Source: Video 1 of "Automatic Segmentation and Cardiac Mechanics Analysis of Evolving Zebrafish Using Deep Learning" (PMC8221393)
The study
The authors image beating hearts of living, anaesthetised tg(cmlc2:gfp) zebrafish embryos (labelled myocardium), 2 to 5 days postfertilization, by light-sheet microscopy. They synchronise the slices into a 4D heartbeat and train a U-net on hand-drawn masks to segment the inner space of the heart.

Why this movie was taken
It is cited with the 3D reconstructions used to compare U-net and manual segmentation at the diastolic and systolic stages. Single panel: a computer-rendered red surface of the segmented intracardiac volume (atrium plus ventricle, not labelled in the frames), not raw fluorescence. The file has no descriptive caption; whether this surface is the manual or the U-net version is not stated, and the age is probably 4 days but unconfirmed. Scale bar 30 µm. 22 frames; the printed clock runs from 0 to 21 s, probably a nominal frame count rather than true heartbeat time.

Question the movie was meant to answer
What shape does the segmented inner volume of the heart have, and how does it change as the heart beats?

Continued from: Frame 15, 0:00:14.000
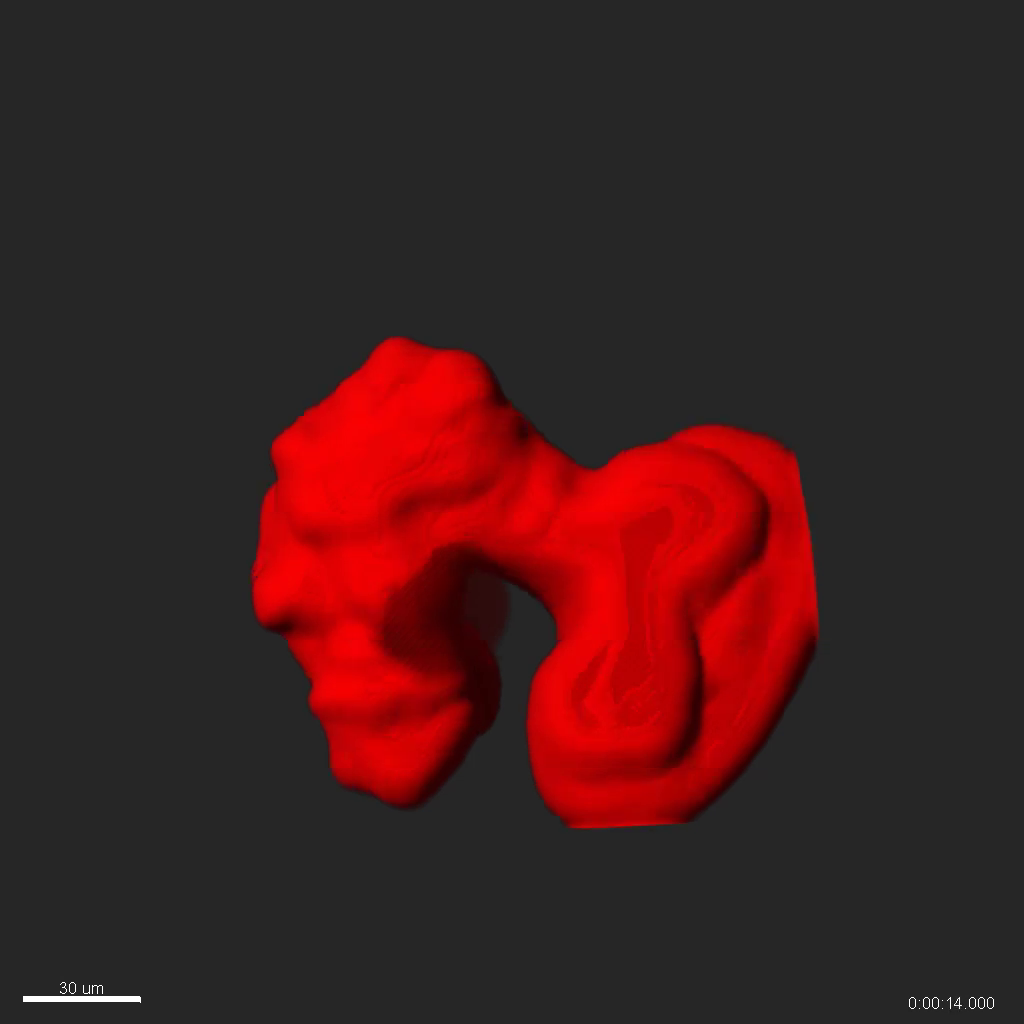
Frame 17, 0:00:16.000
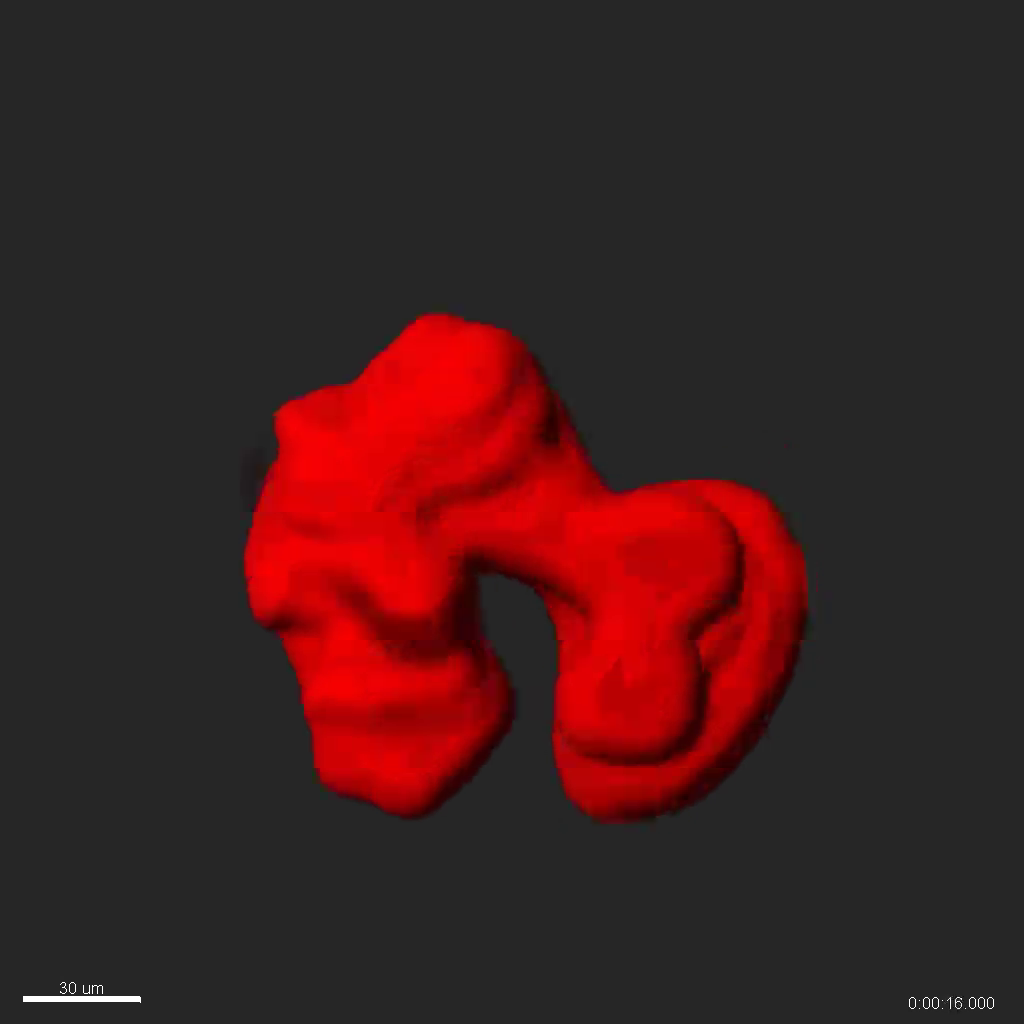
The ventricle has now begun to contract and the atrium to refill, completing the turnaround. The two change together. In the first step the probable ventricle's top sinks about 6 µm while the atrial shoulder above the bridge already pushes out 3-5 µm and the atrial top and tip move 1-2 µm. In the second, larger step the ventricle's top drops about 8 µm more and its cleft-facing wall draws in, about 7 µm overall; the atrial top rises another 5 µm and the shoulder another 10 µm or so. Relaxing atrial cardiomyocytes probably admit venous blood, and the descending ventricle may stretch the atrium toward the canal.

A crease forms where the bridge meets the ventricle, but the bridge is still about 32 µm wide, only slightly below its widest. A valve could already have closed inside it, since the leaflets are unlabelled. The ventricle's flat outer side and free end become rounded as it withdraws, supporting clipping at fullest size; true shortening is therefore underestimated.

The rear crest sinks with the ventricle, favouring a ventricular recess, since an outflow-tract base would be expected to fill during ejection.

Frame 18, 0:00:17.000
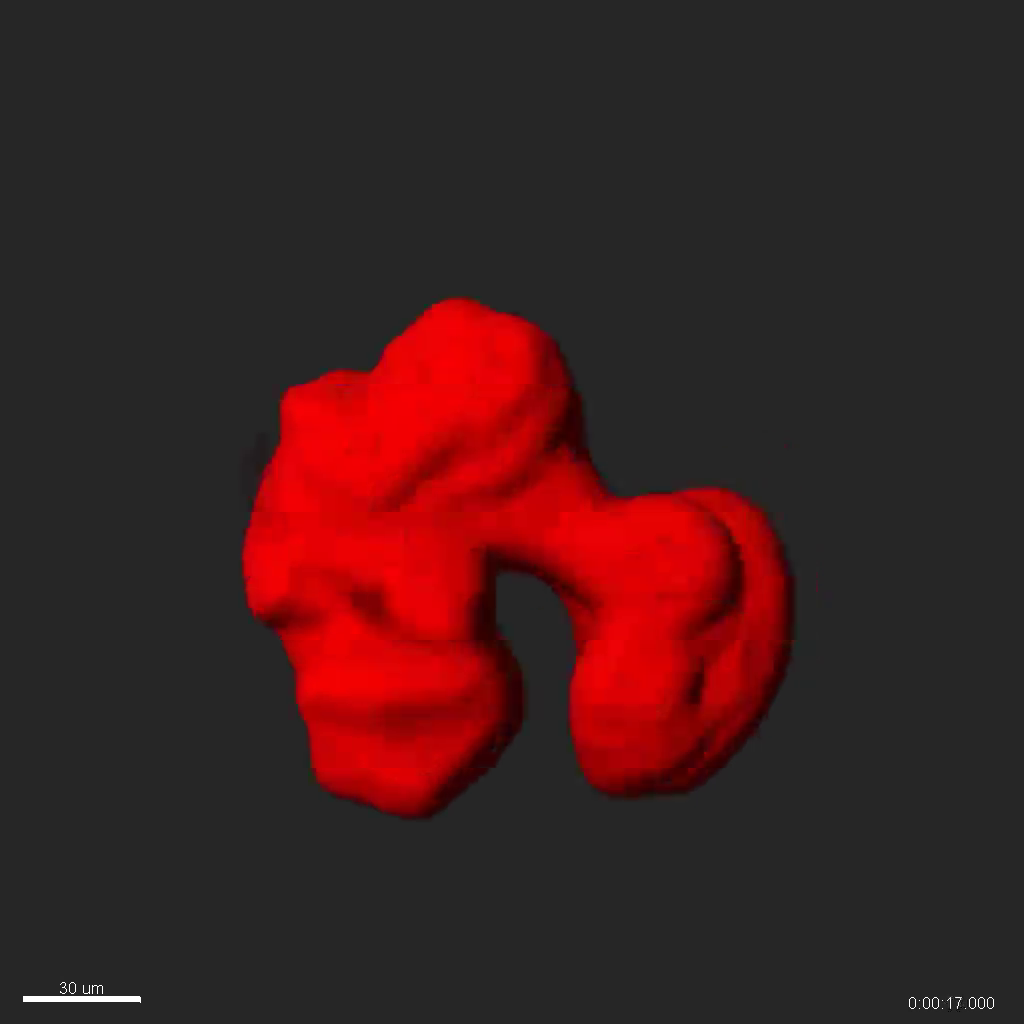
The ventricle is now well into contraction while the atrium refills, and both change together in this step. The probable ventricle shortens from several sides: its free end draws up about 7 µm, its cleft-facing wall moves in about 4-5 µm and its outer side 3-4 µm, while its top sinks only about 2 µm. Earlier its descending top dominated, so shortening has probably spread around the chamber; clipping may have hidden earlier motion of the free end, and tilting of the heart could contribute. The atrium swells about 4 µm at its top and 6 µm at its bridge-side shoulder, its front pit partly fills, and its lower tip stays put, as if anchored near the venous inlet.

The rim below the ventricle's lower bulge disappears and the outer fold thins, leaving a dark slit between them. Infolding trabeculae or wall could be squeezing blood from that space. The same loss of rim occurred at clock 1, so the next beat, or a replay of the synchronised one, has reached that phase.

The bridge narrows from about 32 to 28 µm as the ventricle shrinks. That is compatible with a closing canal, but equally with the neck being drawn in along with the ventricular wall.

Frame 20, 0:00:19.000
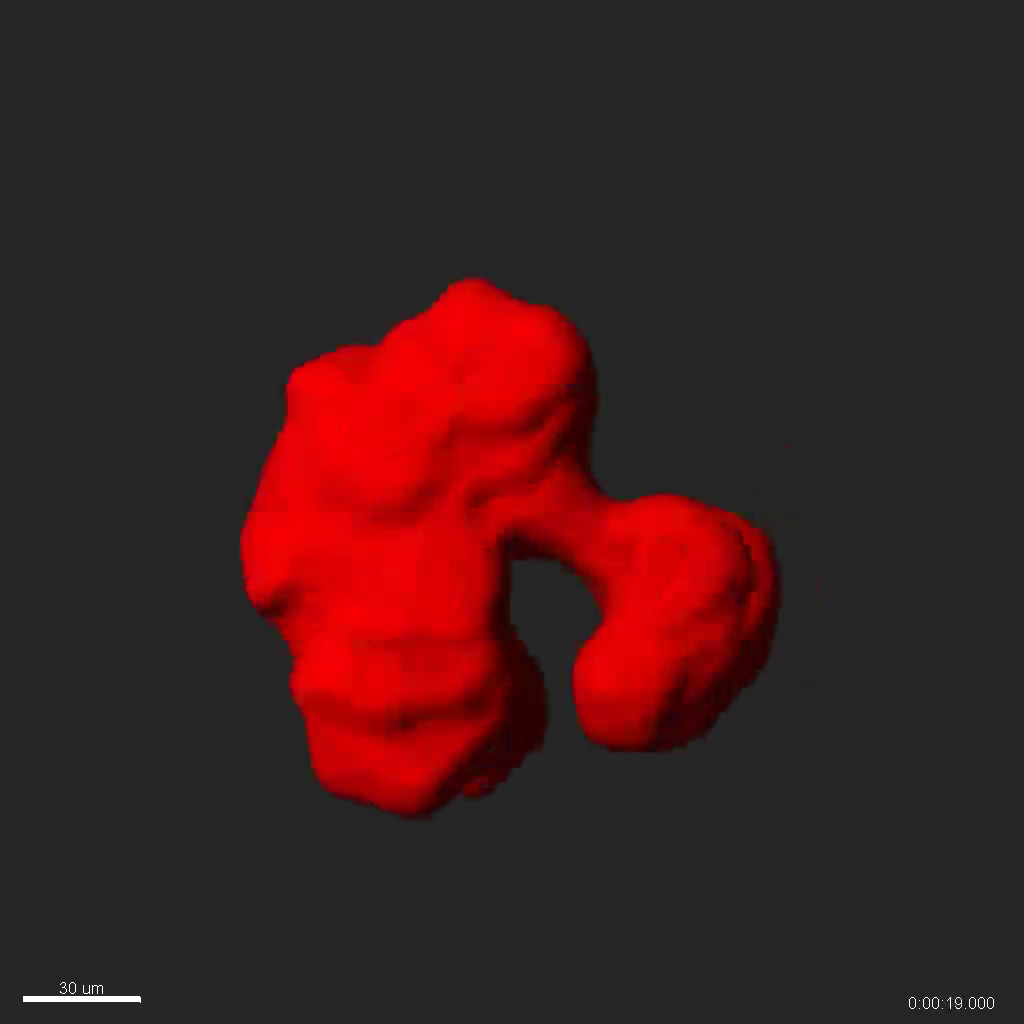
The ventricle is in late contraction and still emptying while the atrium refills. The probable ventricle's free end draws up about 11 µm, its inner wall next to the bridge pulls in about 8 µm, and its lower outer flank draws in about 13 µm, mostly in the later step. Its lower cleft-facing side stays put and its upper outer side moves only about 3 µm, so the lumen bends into a bean. The atrium's top rises about 5 µm and its bridge-side shoulder pushes out about 5 µm, both slowing later, as expected when filling nears completion. Its front pit disappears and its rear bulge swells into the cleft, while its outer wall and lower tip stay fixed.

The bridge narrows by a further quarter or so, from about 28 to 20 µm. This fits canal closure during ejection, but the width has followed the ventricle's size since contraction began, so it is no independent sign of the valve. The ventricle's slit and most of its outer fold merge into the main lumen, probably as contracting walls and trabeculae close the recesses. This repeats the shape seen between clocks 2 and 3, but a replayed beat would not be independent confirmation.

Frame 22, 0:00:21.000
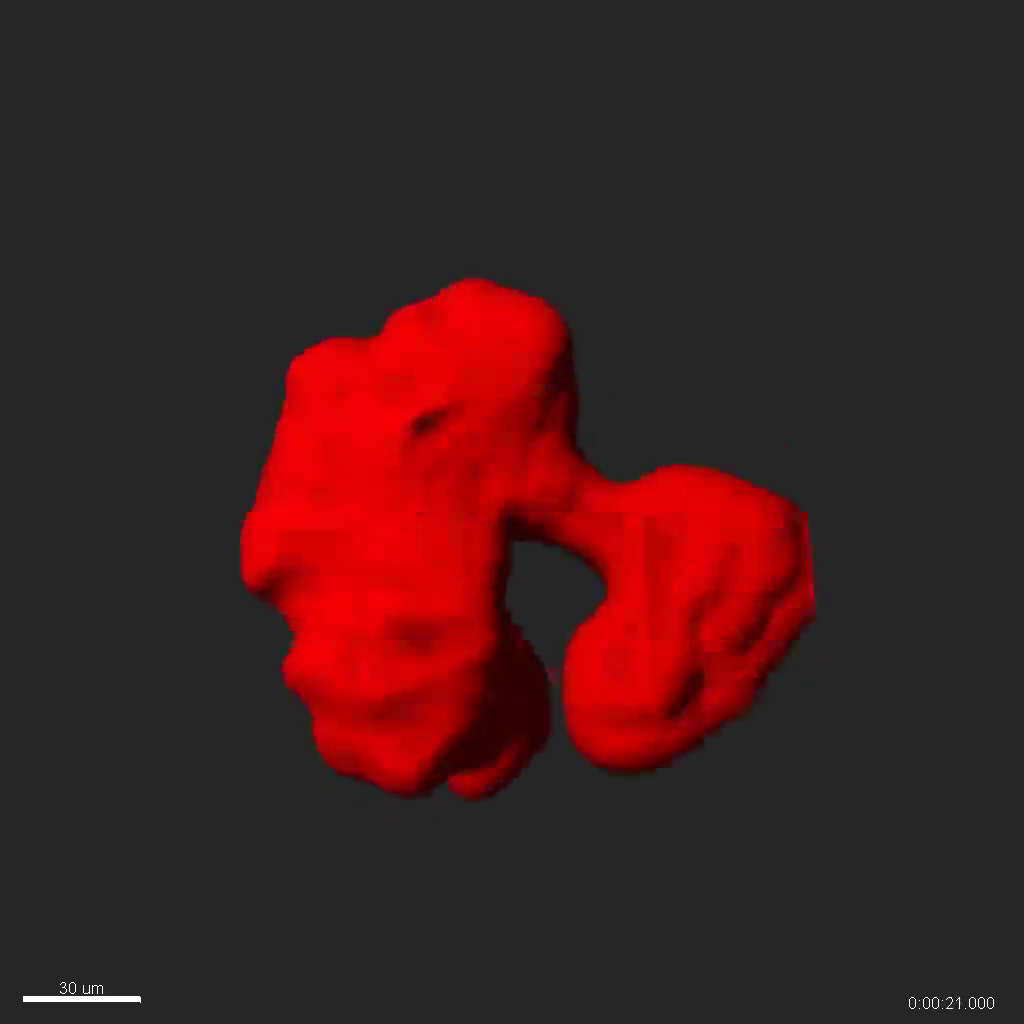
The beat has turned again: the probable ventricle is relaxing and refilling as the probable atrium begins to empty. The ventricle leads, its top and outer side moving out about 3-5 µm while the atrial outline shifts only 1-2 µm. Relaxing cardiomyocytes may therefore start drawing blood in before atrial contraction adds to it. By the end the ventricle has gained about 7-9 µm at those sides and 5 µm at its free end, and its straight outer edge again suggests clipping. The atrium's bridge-side shoulder draws in about 5 µm and its lower tip rises about 5 µm, mostly in the later step; its outer wall stays fixed.

The ventricle's grooves and outer fold reopen, as expected if blood re-enters trabecular recesses. The bridge barely widens, so canal opening gains little support here.

This repeats the clock 5 shape, giving about 16 steps per beat. Known embryonic heart rates (about 2-3 beats per second) would make each step tens of milliseconds, so the clock is probably nominal.

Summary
The embryonic heart moves blood by alternating contraction: the atrium fills the ventricle through the atrioventricular canal, then the ventricle ejects while the atrium refills. The surface is a cast of the space within the labelled myocardium. Chamber identities are inferred, but the larger, lumpy lobe is probably the atrium and the smaller, grooved lobe the ventricle. Shape supports this, as does a companion movie in which a chamber like the smaller lobe is rendered alone and, over three beats, fills in a fast, a slow and a late step before ejecting.

From clock 0 to 3 the ventricle emptied and the atrium expanded. From 5 to 12 this reversed: the atrium shrank and puckered while the ventricle extended until its edges were cut flat. At 14 the heart was near its turnaround. By 16 the ventricle was contracting, and by 19 it was compact beside a swollen atrium. At 21 it was refilling. The connecting bridge was narrowest, about 20 µm, around 3 to 5 and 19 to 21, and widest, about 34 µm, at 14 to 15. It stayed narrow as filling began and was widest as ejection began, so its width does not report valve opening. Clock 16 falls slightly earlier in the beat than 0, and 21 slightly earlier than 5, so one beat takes just over 16 steps.

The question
The movie answers this partly. The inner volume is two lobes folded around a deep cleft and joined by a narrow bridge, as in a looped heart. The lobes change size reciprocally: the atrial outline ranges from about 6,100 to 8,900 µm² and the ventricular from about 2,700 to 6,200 µm². Clocks 12 to 14 show a small, jagged atrium beside a full ventricle, whereas 3 and 19 show the opposite extreme. Clocks 0 and 16, and 5 and 21, show similar shapes recurring. Absolute volumes, ejection fraction and true timing cannot be read from one view with a nominal clock. The ventricle's outer edge is cut straight from 5 to 15 and its free end by 12, hiding its fullest size. Valves, flow and chamber labels are absent, and segmentation accuracy cannot be judged without the raw fluorescence.

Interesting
The atrium empties unevenly. Its bridge-side shoulder travels about 25 µm or more, while its outer wall shifts only about 3 µm. That wall may be tethered or less contractile. I am fairly sure of the pattern but not its cause. Tracking individual cardiomyocyte nuclei would separate tethering, weak shortening and whole-heart tilt.

Ventricular refilling outpaces atrial emptying at first. By clock 6 the ventricular outline had regained about half its range while the atrial outline had lost under a third, and the ventricle moved slightly ahead again at 20. Relaxation may therefore draw blood in before the main atrial contraction. Confidence is low to moderate, because depth is hidden, steps are coarse and slice synchronisation could shift phases. At the opposite turnaround, 14 to 16, neither chamber clearly leads. Fast imaging of labelled blood cells with calcium imaging in both chambers would test this.

Ventricular recesses merge during emptying and reopen during filling, perhaps as trabeculae close and release intertrabecular spaces. Recurrence makes real motion plausible, but smoothing or segmentation could contribute. The raw myocardial fluorescence should be compared at matched phases, along with erbb2 mutants, known to lack trabeculae (PMC5477525).

